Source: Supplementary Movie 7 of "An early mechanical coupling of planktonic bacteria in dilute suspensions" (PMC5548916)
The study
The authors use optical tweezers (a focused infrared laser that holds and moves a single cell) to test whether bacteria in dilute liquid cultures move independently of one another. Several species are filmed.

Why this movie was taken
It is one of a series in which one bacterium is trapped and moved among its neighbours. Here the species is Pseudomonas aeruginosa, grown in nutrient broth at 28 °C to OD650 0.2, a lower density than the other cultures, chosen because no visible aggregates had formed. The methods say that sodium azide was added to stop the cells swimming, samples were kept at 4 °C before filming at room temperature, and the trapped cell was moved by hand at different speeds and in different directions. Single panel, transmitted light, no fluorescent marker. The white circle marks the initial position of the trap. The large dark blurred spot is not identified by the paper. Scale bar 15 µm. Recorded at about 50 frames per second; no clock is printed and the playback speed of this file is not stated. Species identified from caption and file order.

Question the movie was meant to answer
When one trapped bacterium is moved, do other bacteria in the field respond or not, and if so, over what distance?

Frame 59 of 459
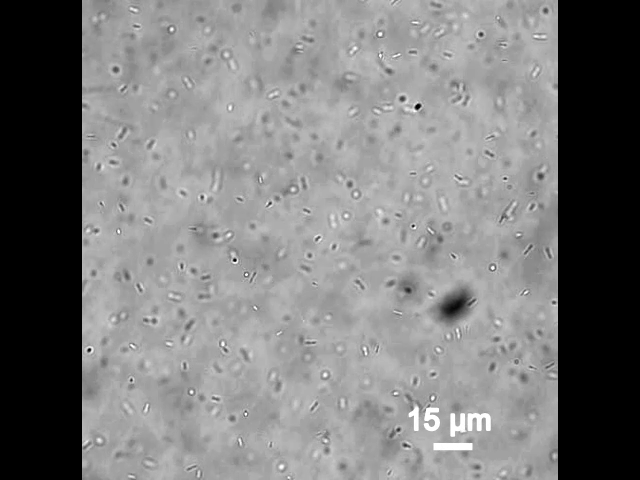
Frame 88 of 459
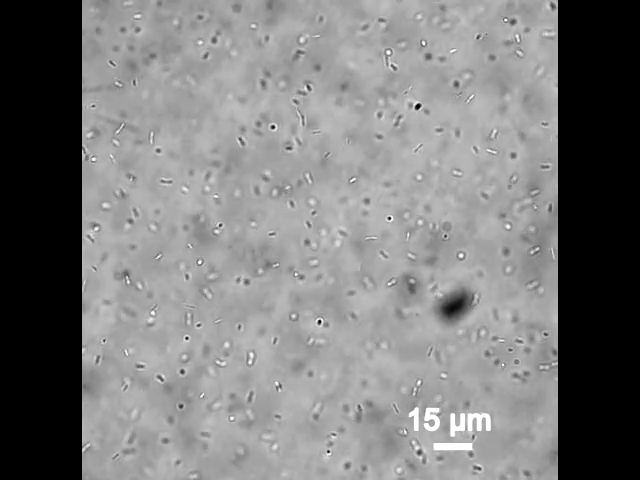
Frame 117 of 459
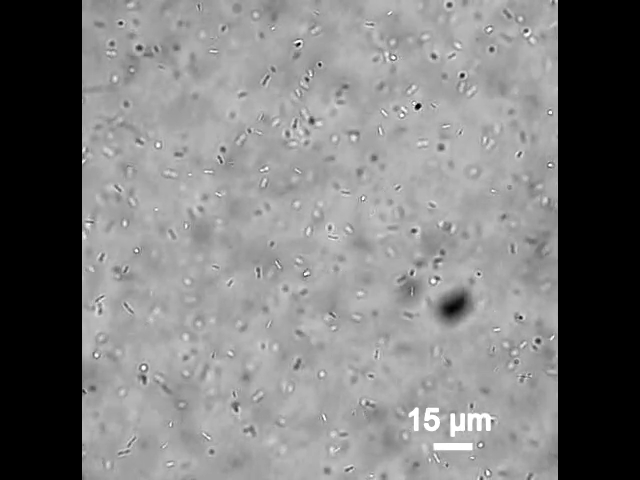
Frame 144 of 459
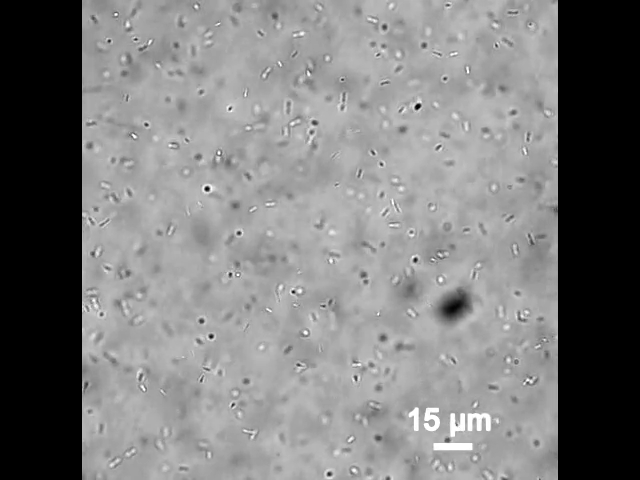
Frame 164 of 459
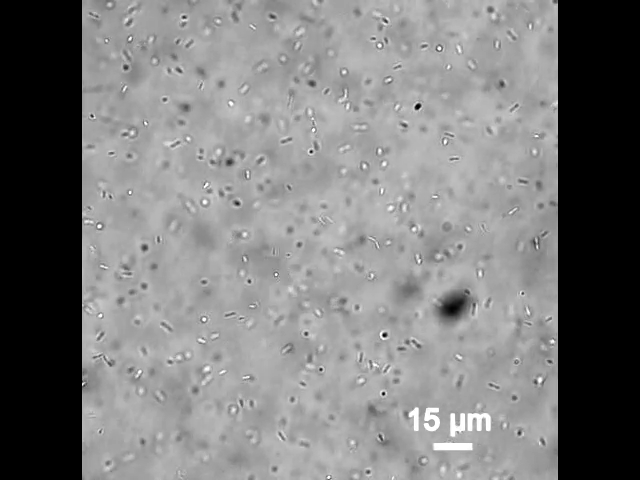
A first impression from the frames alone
The neighbours' response fades more slowly with distance than flow from one small dragged body should. Seen (measurements in the notes): in fast strokes of 47 µm, cells at 5–15 µm shift 2–3 µm, those at 20–30 µm 1.3–2 µm, those at 40–50 µm about 1 µm, and those at 75–95 µm 0.4–0.5 µm. Established: a small body dragged through unbounded viscous liquid gives a calculable displacement, and nearby walls make it fall faster. Inference: a rough point-force integral over the stroke, scaled to match the nearest cells, gives about 0.4–0.5 of the near value at 25 µm and about 0.25 at 45 µm, whereas the cells show about 0.65 and 0.4. The excess therefore lies at middle and long range, not next to the path. A soft matrix shared by many cells could spread force this way. So could a small in-step sway of the whole sample, several cells stacked along the beam, or poorly matched depths near the path.

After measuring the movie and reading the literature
Neighbour motion fades like ordinary stirred liquid
When a trapped bacterium is swept back and forth, cells 15 to 100 µm away move about as much as liquid pushed by a small object would move them, so the apparent long reach comes from unexpectedly weak motion close to the path, part of which remains unexplained.

The first reader saw distant cells move too much compared with cells near the dragged bacterium, and suggested a soft matrix. What is missing comes first: there is no cell-free control among the movies, depths cannot be measured, and no model I ran fully reproduces the weak motion beside the path.

The response is real. The trap sweeps 48 µm sinusoidally in six epochs. Among the better-measured tracks 2,865 of 2,983 follow it, and a trap signal shifted by a quarter period gives nearly zero. The reader's middle and far displacements hold; the near value rests on two tracks per bin.

Dividing velocities by the point-force prediction separates two effects. Close to the trap, within 15 µm, cells move only 0.59-0.83 of what those at 15-30 µm imply, in 12 of 12 epoch-filter tests. From there outward the sharp filter shows no middle excess in 6 of 6 epochs (0.92-1.01) and a far shortfall (0.82-0.86). A filter admitting blurred cells gives 5-10% excess at 35-55 µm, significant in 3 of 6. The slow fade is therefore mainly a near deficit.

Other signs fit liquid flow: two-fold stronger motion along the stroke, almost no elastic phase in 5 of 6 epochs, and a negative uniform offset in 6 of 6. Response strength follows the size of the trapped object's image (rho 0.90, 31 windows), and a clump is visible late.

Several measurements go against a simple reading. A bare point force fails the formal fits; softening of 17-27 µm plus an offset or wall is needed, sideways motion is 15-39% too strong, and one slow epoch has a small elastic-like term. Motion along the stroke is 12-15% high at long range in E3. Simulated depth scatter and stacked loads reach near ratios of only 0.77-0.89. In E. coli and S. aureus, 4 of 6 segments show middle excess, and B. subtilis lags far out. In the paper, released cells in PBS hardly move at 15 µm, which I cannot reconcile with flow.

The paper attributes following to a network and argues from B. subtilis pairs against unscreened flow; a referee had raised 1/r flow, and the Methods note that several trapped cells extend reach.

For Movie 7 the matrix inference is not supported. The decay beyond 15 µm is known physics; the cause of the near deficit is open, and polymer that only thickens the liquid remains possible.

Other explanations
Soft matrix spreading force: predicts middle/far excess and elastic phase. Middle excess absent in 6 of 6 (sharp), 5-10% with the broad filter, the size depth scatter gives in simulation. Phase evidence against in 5 of 6 epochs, weakly for in E2. A homogeneous gel also decays as 1/r, so shape alone cannot exclude it. About 0.1 as cause of the slow fade.

In-step sway: needs a positive offset; 0 of 6. About 0.02.

Several cells trapped: supported (rho 0.90, 31 windows; clump). Sets amplitude and softens the near field; included in the best explanation. Cell number in the trap was not counted.

Depth mismatch: lowers near motion in simulation but too little alone; brighter cells show less near deficit (1.41 vs 1.11 at 15-20 µm, E1+E3) though not in every bin. Likely partial.

Near-trap mislinking: in-plane simulation returns 1.01 near, so not enough in the model; real crowded images could be worse. Partial, untested.

Laser-heating flow: not tested; reciprocal strokes should largely cancel (inference). About 0.02.

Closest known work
PMC5548916 (opened) with its review file: nearest. Same movie and same following; attributes it to an extracellular network; already debates 1/r flow and already notes that trapping more cells extends reach. Left as new: the flow-map fit to Movie 7 and the load-response correlation.
PMC4901545 (opened): response against distance from an oscillated bead in crosslinked filament networks; same type of measurement, different material and micrometre range.
PMC9966259 (opened at passages only): cites the 2017 paper; passages found were references, no decay test seen.
PMC11509676 (not opened; openings): far-field hydrodynamics in swimmer-colloid mixtures; different system.
Point-force 1/r flow is textbook knowledge.

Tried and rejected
Per-cell stroke fits near the line: too few tracks. Free power law with softening: worse than offset or wall models in 6 of 6 epochs, exponents 1.35-1.57, i.e. not slower than 1/r. Whole-field sway: wrong sign. My first statement that ±8 µm depth scatter reproduces the near deficit is withdrawn: it gives 0.89 against 0.59-0.83 observed. My first statement that E. coli and S. aureus behave alike is narrowed after a check. Slow-phase frames and wider linking did not remove the near deficit. Constant sinusoid for Movie 1 gave a false quadrature term, re-traced. First other-movie run gave no output. Absolute time base unknown, so no speeds in µm/s.

